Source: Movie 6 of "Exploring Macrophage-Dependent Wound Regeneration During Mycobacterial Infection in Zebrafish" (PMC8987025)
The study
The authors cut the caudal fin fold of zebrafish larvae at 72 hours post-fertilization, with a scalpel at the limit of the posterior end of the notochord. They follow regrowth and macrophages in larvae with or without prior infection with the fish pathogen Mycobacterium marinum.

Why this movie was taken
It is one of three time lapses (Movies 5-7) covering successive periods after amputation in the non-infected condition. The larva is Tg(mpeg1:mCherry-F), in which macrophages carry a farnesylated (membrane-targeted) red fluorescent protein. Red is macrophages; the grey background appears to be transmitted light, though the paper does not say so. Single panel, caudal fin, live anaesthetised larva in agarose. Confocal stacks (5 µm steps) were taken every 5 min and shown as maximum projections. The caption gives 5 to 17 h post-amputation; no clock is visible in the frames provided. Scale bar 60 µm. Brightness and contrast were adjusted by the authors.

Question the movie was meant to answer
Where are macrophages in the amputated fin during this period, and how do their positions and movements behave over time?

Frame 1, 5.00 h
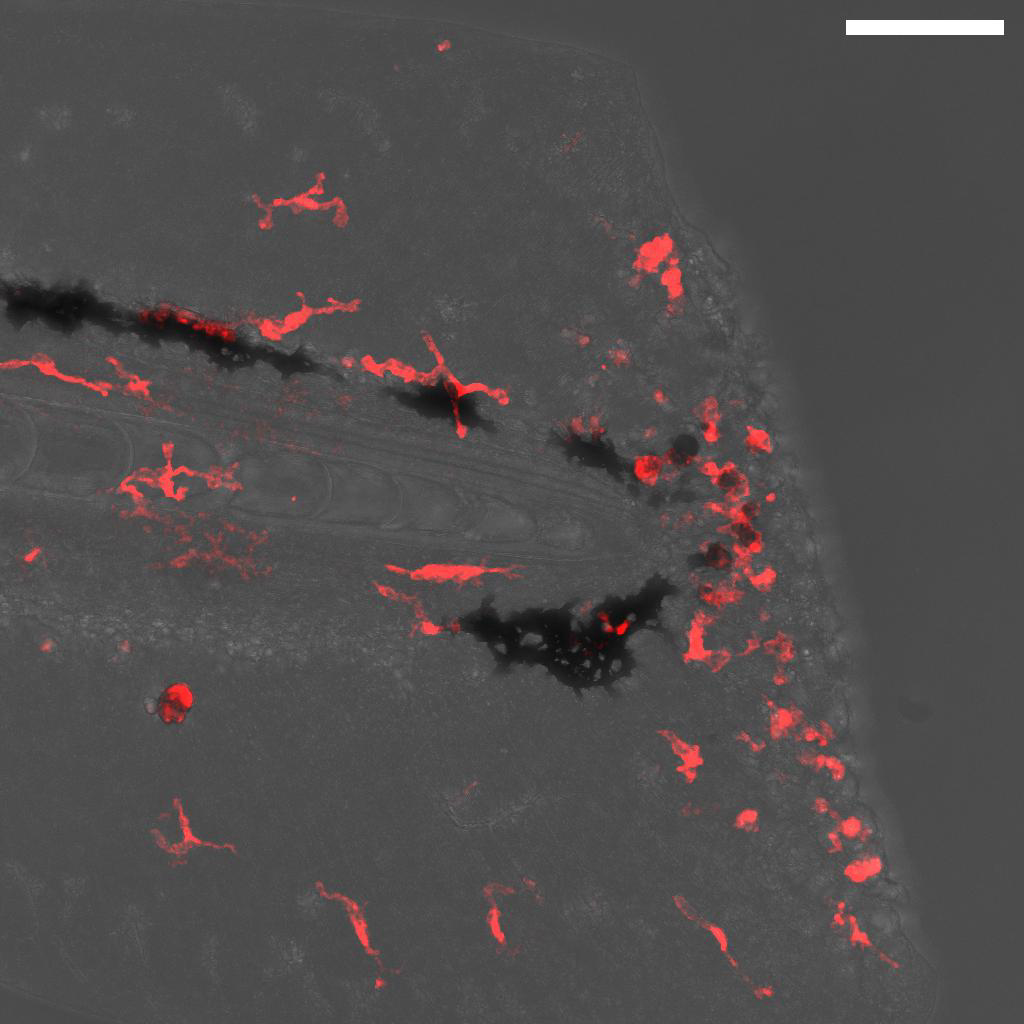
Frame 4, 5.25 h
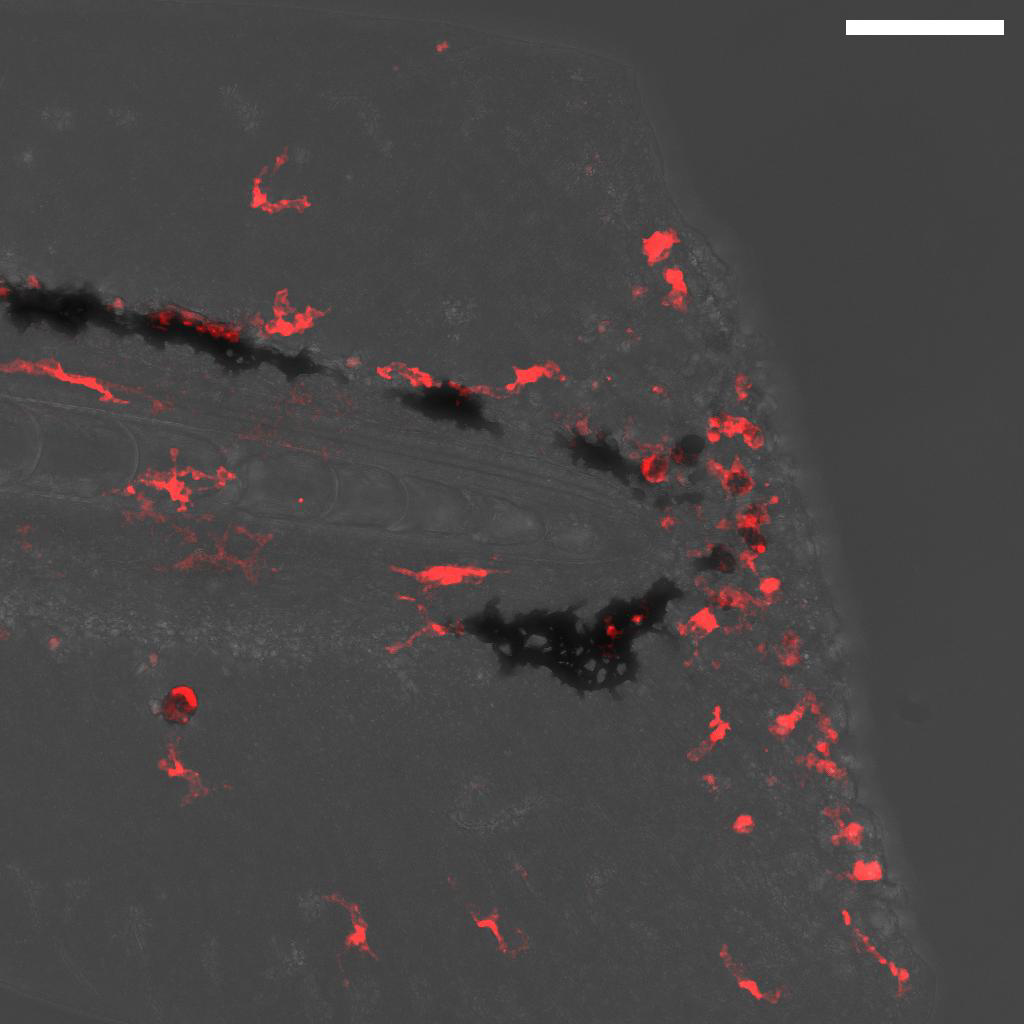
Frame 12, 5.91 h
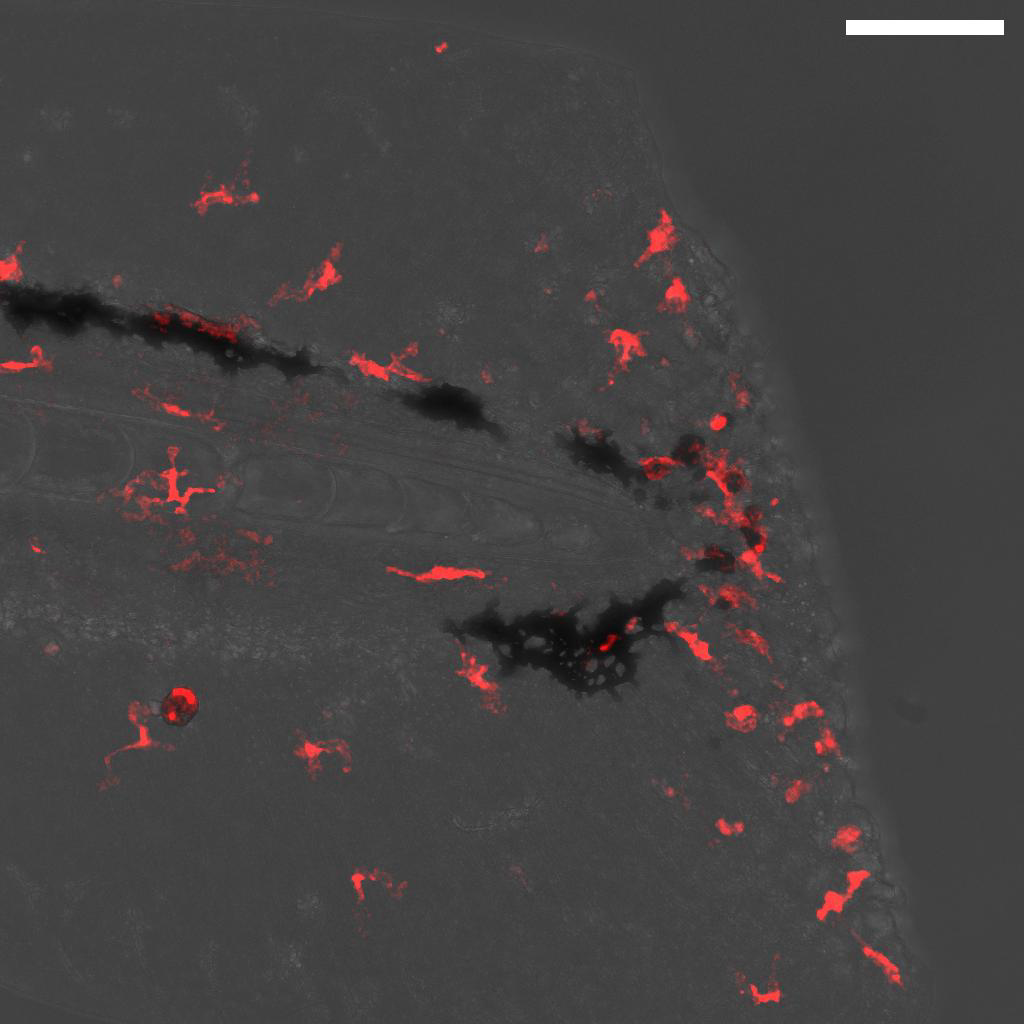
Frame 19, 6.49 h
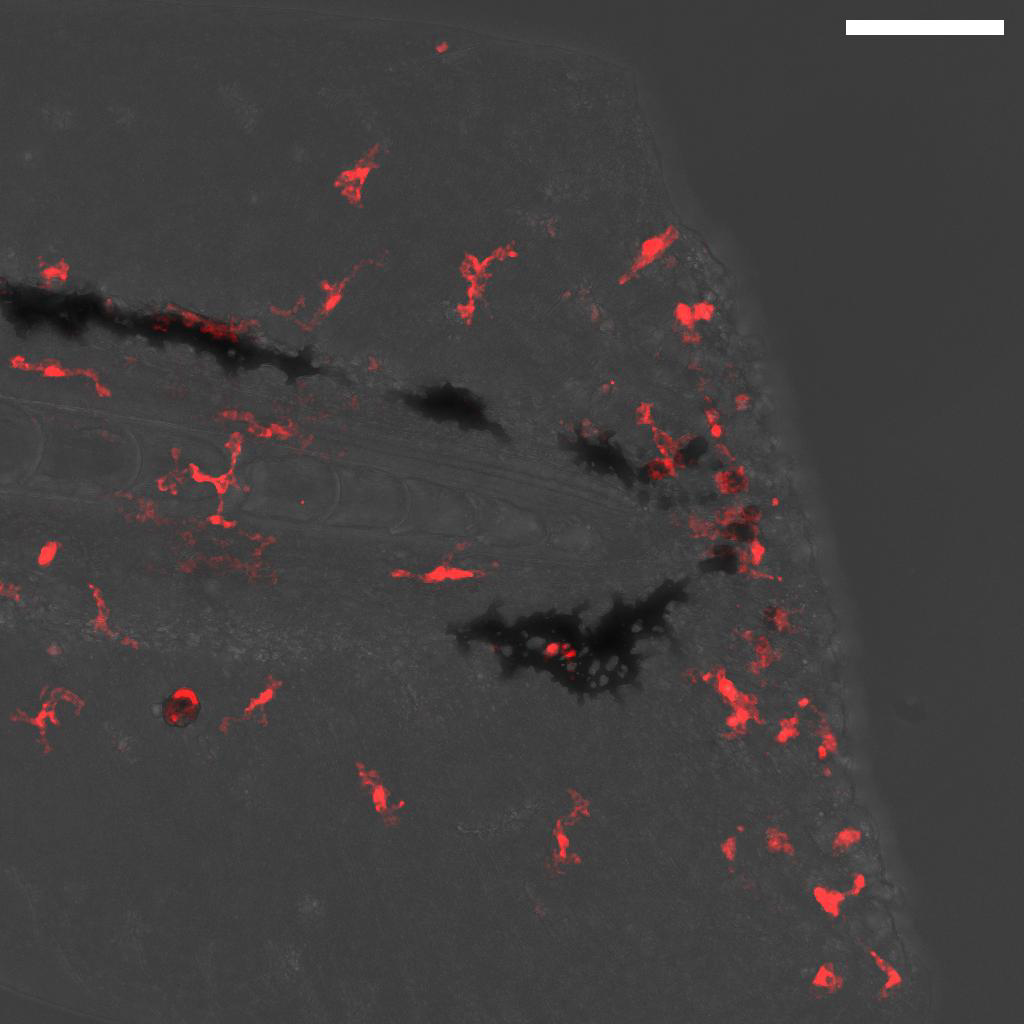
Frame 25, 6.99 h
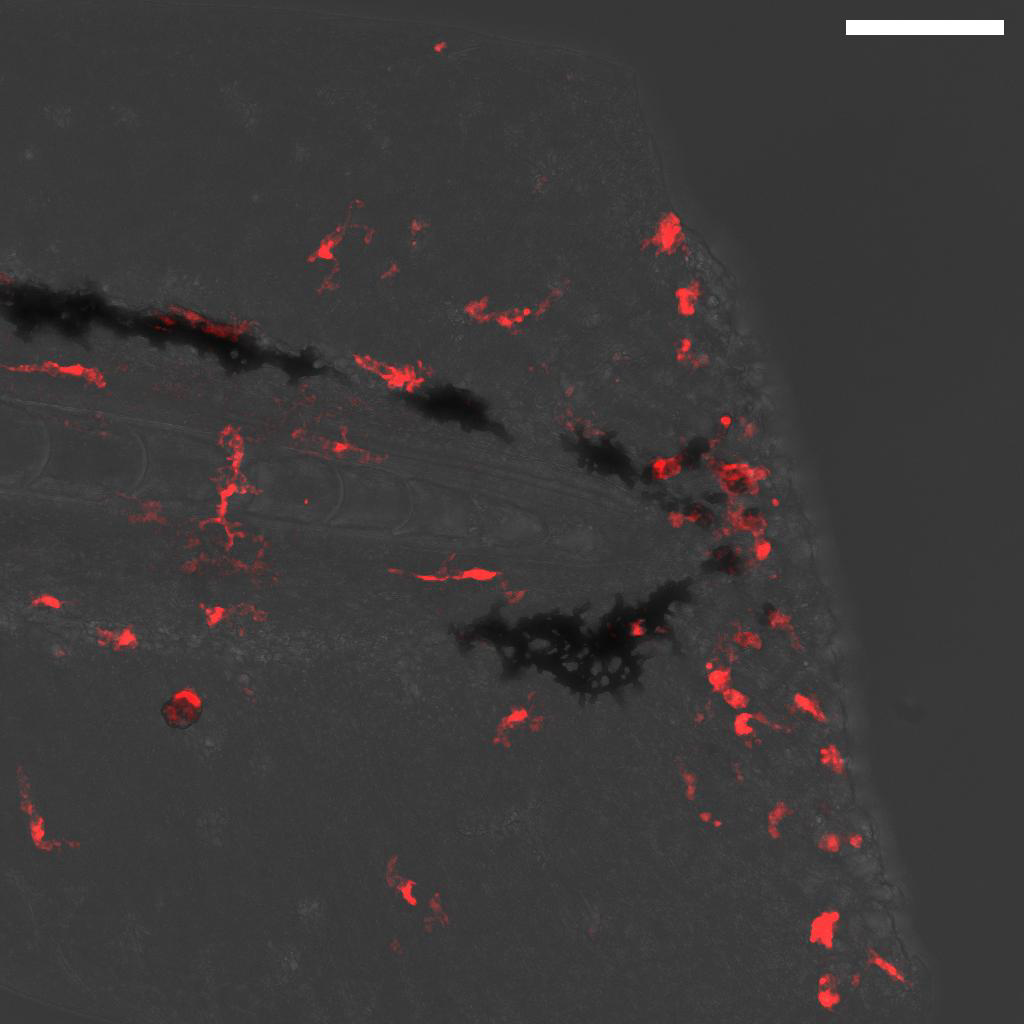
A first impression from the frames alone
Axial tissue advances on a cut edge that does not move, narrowing the wound-side compartment. Seen: the melanophores and the round pigmented body shift posteriorly and slightly ventrally by roughly 10 to 20 µm over 12 h, while the dorsal fold spot and the outer stump outline hardly move. The macrophage band meanwhile changes from a ragged zone into a narrower ribbon along the cut. Inference: part of the band's apparent concentration could be passive, because tissue carries macrophages and dark bodies toward a fixed edge. Stump contraction, notochord or mesenchyme extrusion, or relaxation of the body axis in agarose could drive it. The background treats macrophage position only as cell migration.

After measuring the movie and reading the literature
Tail core slides toward a nearly still wound
In one amputated zebrafish larva the core of the tail slid about 15 micrometres in 12 hours toward a cut edge that hardly moved, squeezing the tissue between; whether this carries immune cells along is unproven, it does not explain their gathering away from the core, and the slide may simply be the larva growing or shifting in its gel.

What could not be tested comes first: no uncut larva was filmed and the rest of the body is out of view, so the cause of this movement is open.

The movement is real. In the main larva, 6 of 6 core landmarks, including the unpigmented notochord tip, moved 12-17 µm posteriorly over 12 h and 3-10 µm ventrally. The cut edge stayed within about 3 µm at five tracked points, and an independent edge finder gave a median shift of zero. Gel debris moved slightly the other way, and a planted shift was recovered. Two notochord septa gave conflicting, low-quality tracks. The gap from notochord tip to cut fell from 88 to 75 µm.

The flow field shows the core sliding almost as a block, with displacement fading to nothing at the margins. Far anterior pigment already moves 14.9 µm, so most of the push begins outside the picture. I infer growth or settling in agarose, with the fin margin held by gel. Movie 5 repeats the narrowing; Movie 7 shows little, and reverses, with weak edge tracking. Wound-driven movement remains possible. Notochord extrusion is unlikely because the notochord was not opened, unlike in the published case.

Does the slide explain the macrophage ribbon? Mostly not. By pixel medians the band shifts 9-10 µm toward the cut in 4 of 4 sectors. Tissue moved enough to match this in 1 of 4, opposite the notochord. On the dorsal flank it moved 0.7-4.0 µm, and far ventrally it moved away from the cut. Two results also count against carriage in the favourable sector: the share of red objects close to the cut did not rise there, and in Movie 5 macrophages in that sector kept a constant distance, 28.7 to 26.8 µm, while the axis advanced. Close to the cut in that sector only 1 of 26 flow points was usable. Tissue compression is seen; passive carriage of macrophages is not shown, and cells were not tracked individually.

The paper does not report tissue displacement in the text and figures examined. Its fin-fold area runs from notochord to edge, so an advancing axis could affect it. The nearest study mapped distal tissue growth in cut and uncut fin folds, after rigid registration. What is left is a modest technical caution: near the notochord, tissue position should be measured beside cell position.

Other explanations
1. Wound-driven movement (contraction, faster distal epidermal growth, mesenchymal migration), about 20%. For: amputation raises distal tissue velocity (PMC3527495); narrowing in 2 of 3 movies, the two early ones. Against: published contraction is complete by about 1 h, the margin here is still and the trunk moves as a block. Test needed: uncut larva in same mount; cannot be run.
2. Straightening or rotation of the body, about 10%. For: 3-10 µm ventral component. Against: movement is mainly along the axis.
3. Notochord extrusion, under 3%. Against: cut lies beyond the notochord and anterior pigment moves equally; published extrusion follows excision through the notochord (PMC6167316).
4. Stage drift or tracking artefact, under 3%. Against: fixed scale bar, opposite debris shift, planted shift.
5. Melanophores spreading, under 3%. Against: unpigmented notochord tip and fold texture move.
6. For the ribbon: arrival and departure of cells, shape rounding, or dimming of faint protrusions rather than displacement. Likely contributes: red and grey both dim, and pixel medians and object counts disagree in some sectors.

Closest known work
PMC3527495 (passages opened) is nearest. It maps epidermal velocity in cut and uncut fin folds at 2-4 dpf, 5 larvae per condition: radial distal growth even in uncut fins, faster after amputation, with a 0-10 µm/h colour scale; also contraction within the first hour. Same: distal tissue movement in cut fins. Differs: its movies were rigidly registered, which would remove much of an axial slide; no macrophages in the passages read. Left as new: the core approaching a nearly still cut edge, and its comparison with macrophage positions.
PMC6167316 (passages opened): body-axis contraction and notochord-bead extrusion minutes after tail excision. Differs in cut, timing and direction.
PMC13096779 (abstract only): growing tailbud needs stage tracking; younger embryos.
PMC6123791 and other mounting papers (abstracts only): no matching measurement seen.
PMC7917198, PMC11705633 (abstracts only): leukocyte migration at tail wounds; abstracts do not mention subtracting tissue flow.

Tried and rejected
Row-profile edge correlation locked onto interior features. First tracking run printed nothing and one picture call partly failed. Absolute red threshold was confounded by dimming. The automatic edge finder had an outlier row and lay up to 45 px inside the straight line in the dorsal-most row, so distances to the straight line are less exact there; changes over time are less affected because the edge median moved 0.0 µm. Septa, dorsal spot, fin corner and Movie 7 edges gave poor tracks. Movie 5 macrophage sectors away from the axis were too variable to use (sd up to 18 µm). Individual macrophages were not tracked.

